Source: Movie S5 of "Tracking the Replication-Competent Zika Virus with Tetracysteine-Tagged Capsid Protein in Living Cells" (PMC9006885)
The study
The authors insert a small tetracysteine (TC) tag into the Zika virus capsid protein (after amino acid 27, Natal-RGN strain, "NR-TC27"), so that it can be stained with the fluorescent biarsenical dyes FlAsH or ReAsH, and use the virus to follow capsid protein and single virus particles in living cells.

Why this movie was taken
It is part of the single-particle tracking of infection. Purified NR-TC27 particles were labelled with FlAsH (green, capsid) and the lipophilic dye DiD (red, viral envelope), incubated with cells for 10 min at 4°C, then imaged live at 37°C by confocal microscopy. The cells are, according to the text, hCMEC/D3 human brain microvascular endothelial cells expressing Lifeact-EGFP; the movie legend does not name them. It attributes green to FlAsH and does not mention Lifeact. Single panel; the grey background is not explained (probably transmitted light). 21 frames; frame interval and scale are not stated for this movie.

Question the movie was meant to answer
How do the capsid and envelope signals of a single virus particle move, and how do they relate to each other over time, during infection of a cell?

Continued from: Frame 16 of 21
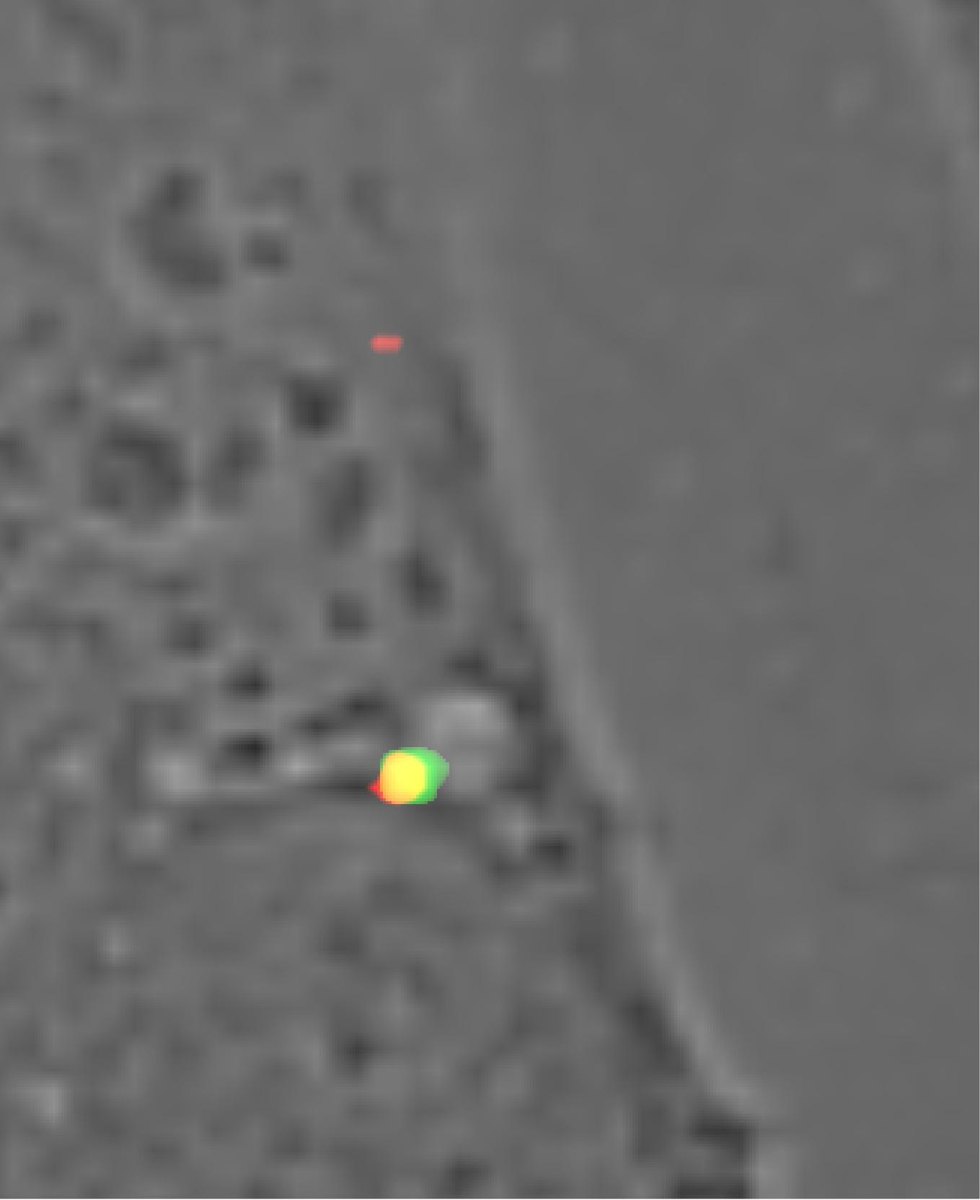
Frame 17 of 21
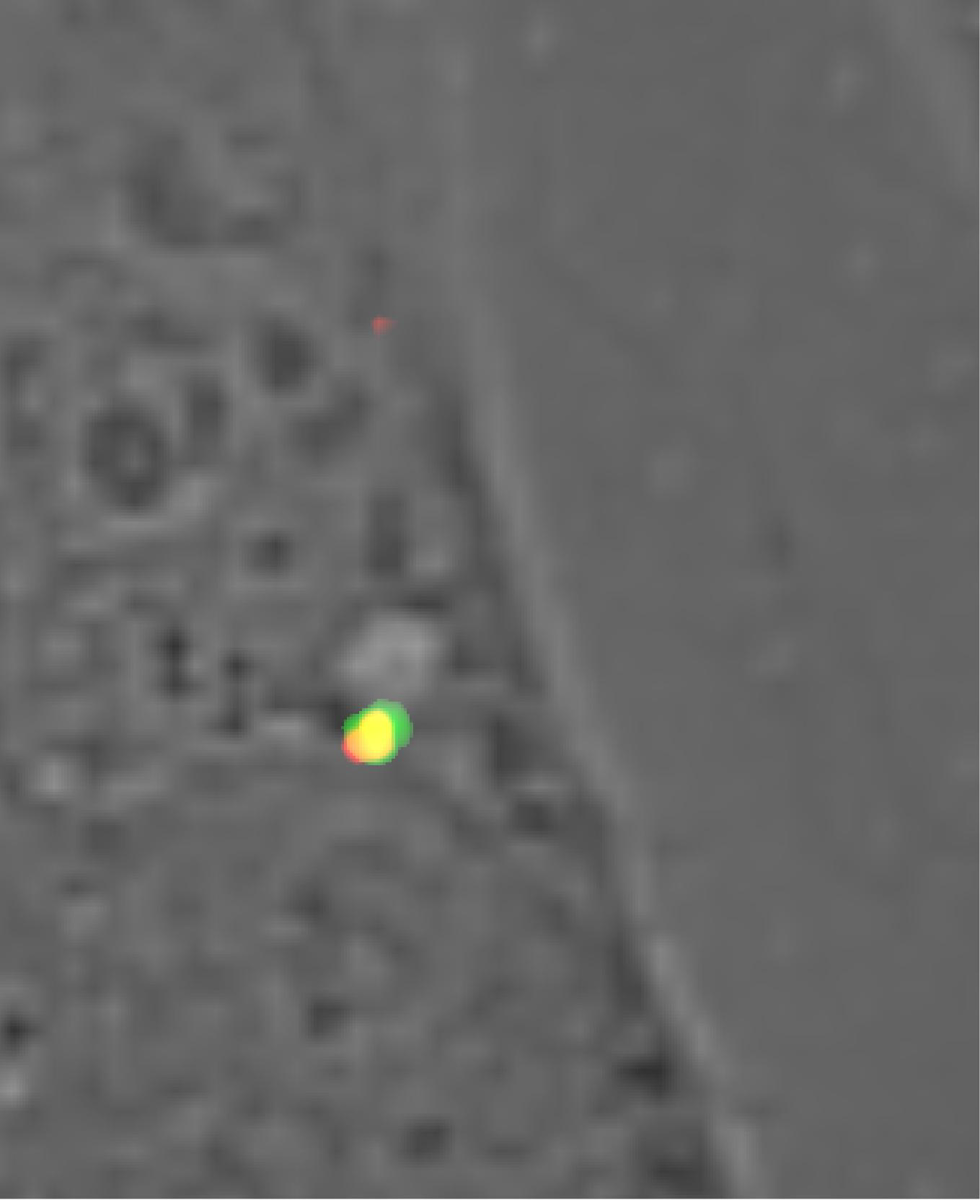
The virion is now probably being carried with the surrounding cytoplasm rather than making another run of its own. It shifts by a little over half the vacuole-like body's width, in the same direction and by much the same amount as several nearby dark granules. The cell margin also draws inward while the specks beyond it barely move, so this looks like local cell retraction or cytoplasmic flow, not reframing. Such co-movement fits a carrier embedded in cytoplasm, but a particle on the moving cell surface could be carried too.

The vacuole-like body travels about its own width and slides past the virion, which now lies at its nucleus-facing rim. The body is compact and evenly bright again, so its stretched look in frame 16 was probably not fusion.

DiD still overlaps capsid strongly and protrudes inward for a third frame. That persistence fits misalignment or several labelled objects better than progressive uncoating.

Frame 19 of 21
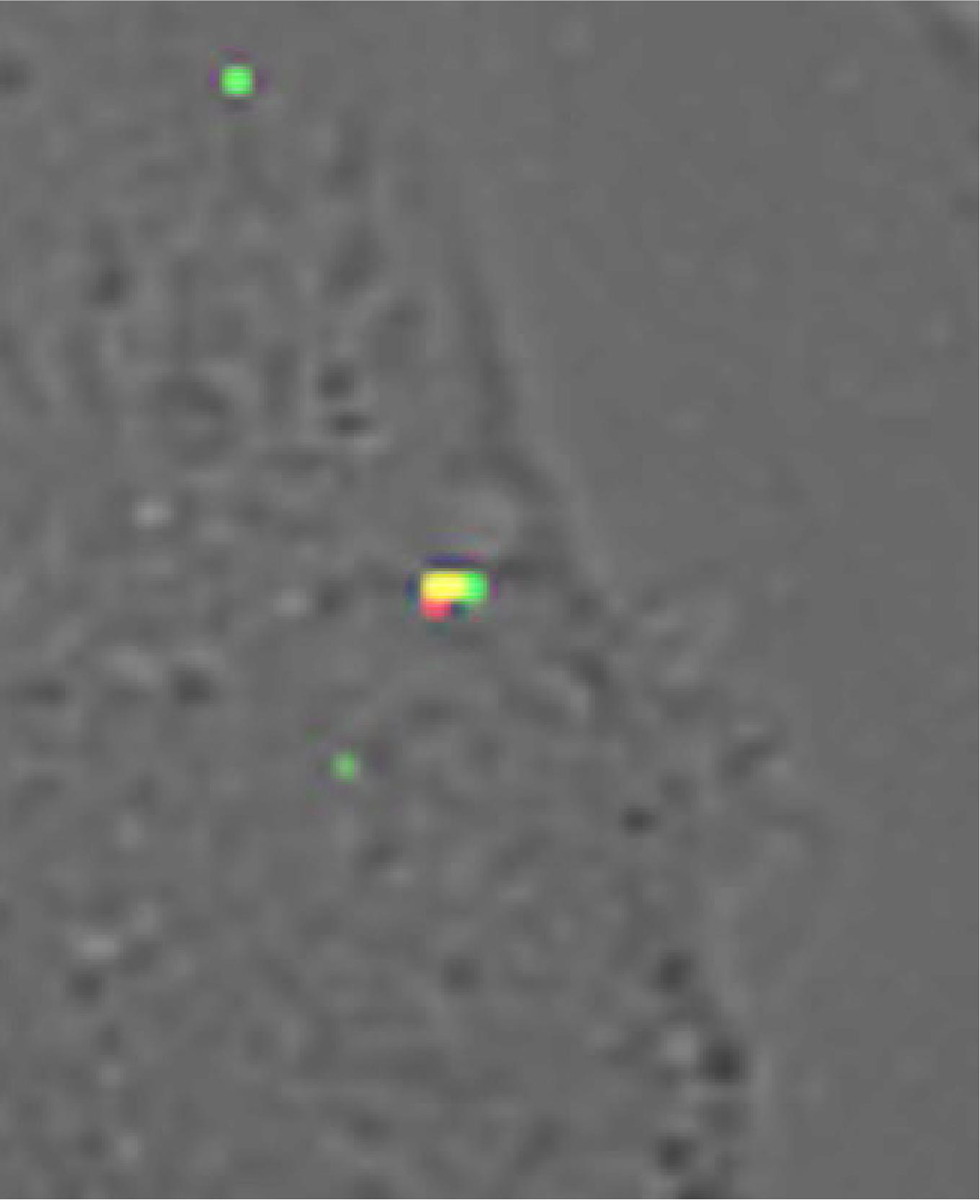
The cell pushes out a new ruffled protrusion from a smooth stretch of its margin, beside the nuclear flank. Its dark folds spread along the margin and outward over two frame steps, about 200 s. This is probably an actin-driven ruffle, though membrane blebbing is possible, and nothing links it to the virion.

The view is now shown at about 10% lower magnification and re-cropped, which makes most of the apparent jump. In the wider view the virion moves only about 1.4 µm over the two steps, away from the nuclear pole. The vacuole-like body, which fades and reappears faintly, moves much the same way, while the substrate beyond the cell stays still. The virion still lies at the body's nucleus-facing rim, so shared cytoplasmic movement explains this better than a separate motor run.

The capsid signal weakens: at unchanged display in the wider view its spot falls to about half its frame 18 area, while DiD stays the same. Focus, bleaching or partial loss of capsid could each do this. DiD still mostly overlaps capsid, on the usual side, so uncoating is not shown.

Two capsid-channel spots without DiD appear, one deep in the cell and one farther up. They are absent from the same exposure in the wider view, so a more sensitive display probably reveals them, and neither was seen leaving the tracked particle. Freed cores or nonspecific FlAsH are possible; Lifeact-EGFP is less likely, because neither cell cortex nor ruffle shows signal.

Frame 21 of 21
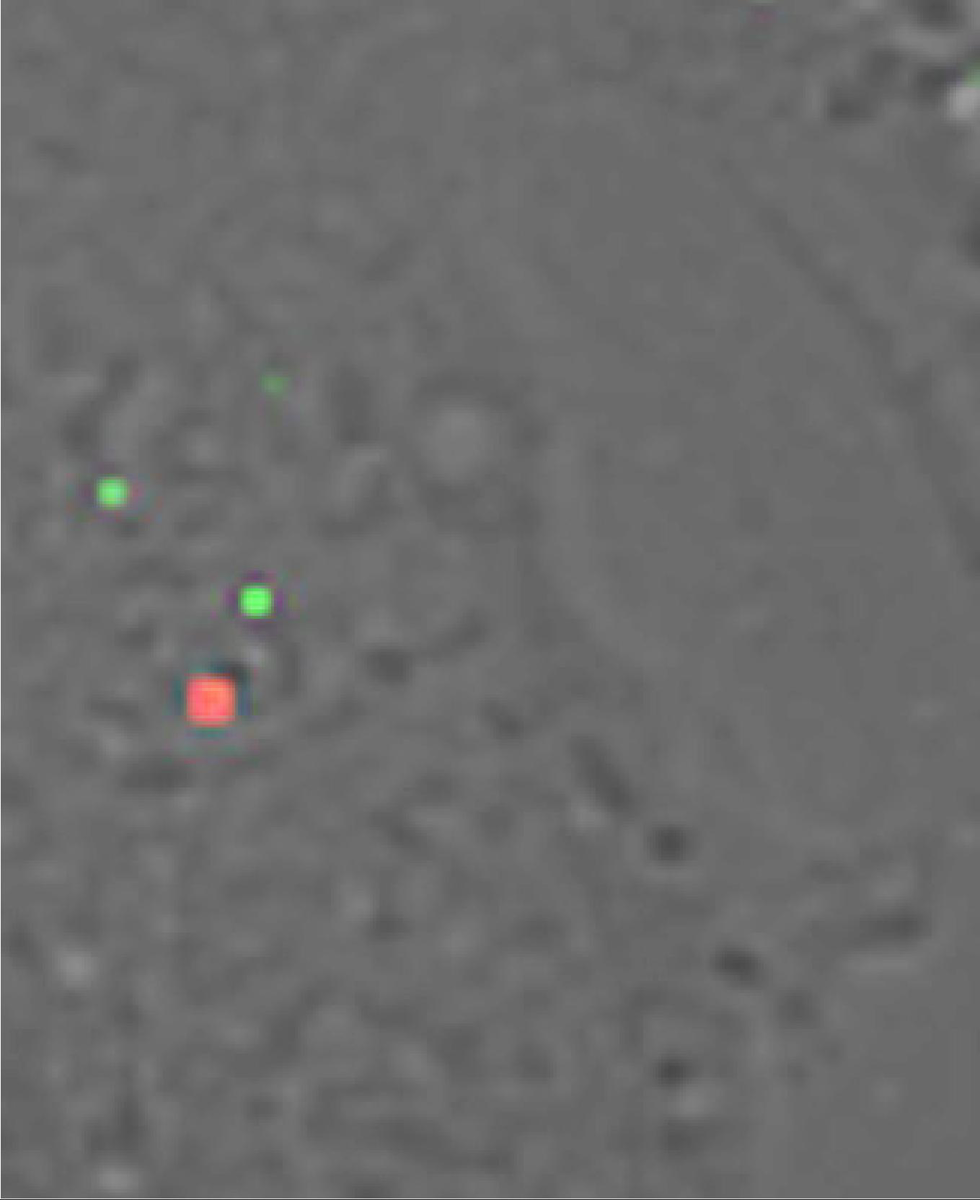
The virion's capsid and membrane signals separate for the first time, as expected if the envelope has fused with an endosome and released the core. They lie side by side within one frame step, centres 1.2 µm apart, and about 2.6 µm apart in the last frame, slightly more than a vacuole-body width. Their offset never exceeded 0.45 µm before, and its constant direction since frame 1 marks it as misalignment, not early separation. Both signals also end farther inward from that body, so reframing and cell-margin changes cannot explain the growing gap. DiD moves farther inward and stays compact and undimmed, consistent with dye held in a small endosome; in other work viral membrane dye can stay punctate for minutes after fusion (PMC3764215).

The capsid spot is now much smaller, under half its frame 19 area, while DiD is not. A core losing capsid, bleaching or focus could explain this, but so could a wrong link: in the last frame another capsid-only spot nearby is of similar size, and this view shows such spots without any visible origin.

Uncoating is the natural reading but is not proven. Two labelled particles sharing a carrier could also have parted. The separated capsid signal cannot tell cytosol from vesicle, and FlAsH reports capsid rather than RNA. The last clocked exposure is frame 19, near 30 min, so separation came later than that; the remaining intervals are unknown. In Vero cells Zika envelope and capsid routes part at 10–15 min (PMC6500006), so this would be a late event.

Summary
A Zika virion packs capsid and RNA inside an envelope membrane. In other work, flaviviruses enter mainly by clathrin-mediated endocytosis, and endosomal acid triggers the fusion that frees the core, for Zika in late endosomes (PMC6500006). The paper's wider, clocked view of the same cell (Movie S4) puts exposures about 100 s apart, up to frame 19 near 30 min. A particle carrying FlAsH-capsid and DiD starts near the cell margin (frame 1), moves about 6 µm (frame 3) and continues into the strip between nucleus and cell edge (frame 5), where it pauses for minutes. Frames 6–7 show one exposure twice and omit another. The particle returns about 7 µm by frame 8, back-steps in frame 10 and comes back to the nuclear pole by frame 11. It touches or overlaps a vacuole-like body in frames 11 and 13–14, re-enters the strip in frame 15 and moves inward to the nuclear pole in frame 16. Net speeds never exceed about 0.07 µm/s. Reversing moves past nearly stationary landmarks could reflect an endosome pulled by opposing microtubule motors, but at this sampling confined or surface diffusion is not excluded, and neither internalisation nor motors are shown directly. A ruffle forms by frame 19. The capsid signal roughly halves in frame 19; capsid and DiD lose overlap in frame 20 and are farther apart in frame 21. The last two intervals are unknown.

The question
The movie answers this partly. Capsid and envelope signals travel together through pauses, moves and reversals in frames 1–19, about 30 min, with centres never more than 0.45 µm apart. DiD always lies on the same, nuclear-facing side, so this offset is probably channel misalignment. They separate to 1.2 and then 2.6 µm in frames 20–21, when DiD lies farther inward, undimmed, and the capsid spot has shrunk. That order fits transport of an intact virion followed by membrane fusion and core release. It does not prove uncoating: two particles may have parted, or the final capsid spot may belong to another track, since a capsid-only spot of similar size lies nearby. Missing endosome, pH and RNA markers prevent locating fusion, and dye and core can stay together for minutes after fusion (PMC3764215), so separation need not time it.

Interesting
First, the particle shuttles repeatedly over the same stretch of cell edge beside the nucleus before moving inward (frames 8, 10–11, 15–16). This could be a tug-of-war between dynein and kinesin on an endosome. I am confident of the reversals, much less so of the motors, because a virus diffusing on the surface could cover similar distances in 100 s (PMC2592694). Imaging at several frames per second with Rab5 and microtubule markers, and nocodazole or dynein inhibition, would test it.

Second, the particle meets the bright vacuole-like body several times (frames 11, 13–14, 16–17), and the two move together in frames 13 and 17–19. This could be transient contact with a larger endosome or a lipid droplet, shared cytoplasmic movement, or chance overlap. My confidence is low. Fluid-phase dextran, Rab7 and a lipid-droplet dye in three-dimensional imaging would distinguish these.

Third, capsid-channel spots without DiD appear in frame 19, before the tracked labels part, but are absent from the same exposure in Movie S4, so display sensitivity decides whether they are seen. They could be freed cores or FlAsH background; Lifeact-EGFP puncta are less likely, as no cortical actin signal is visible. Confidence that they are cores is low. Untagged virus, a uniform display range, RNA co-labelling and bafilomycin, which should prevent acid-triggered separation, would test this.

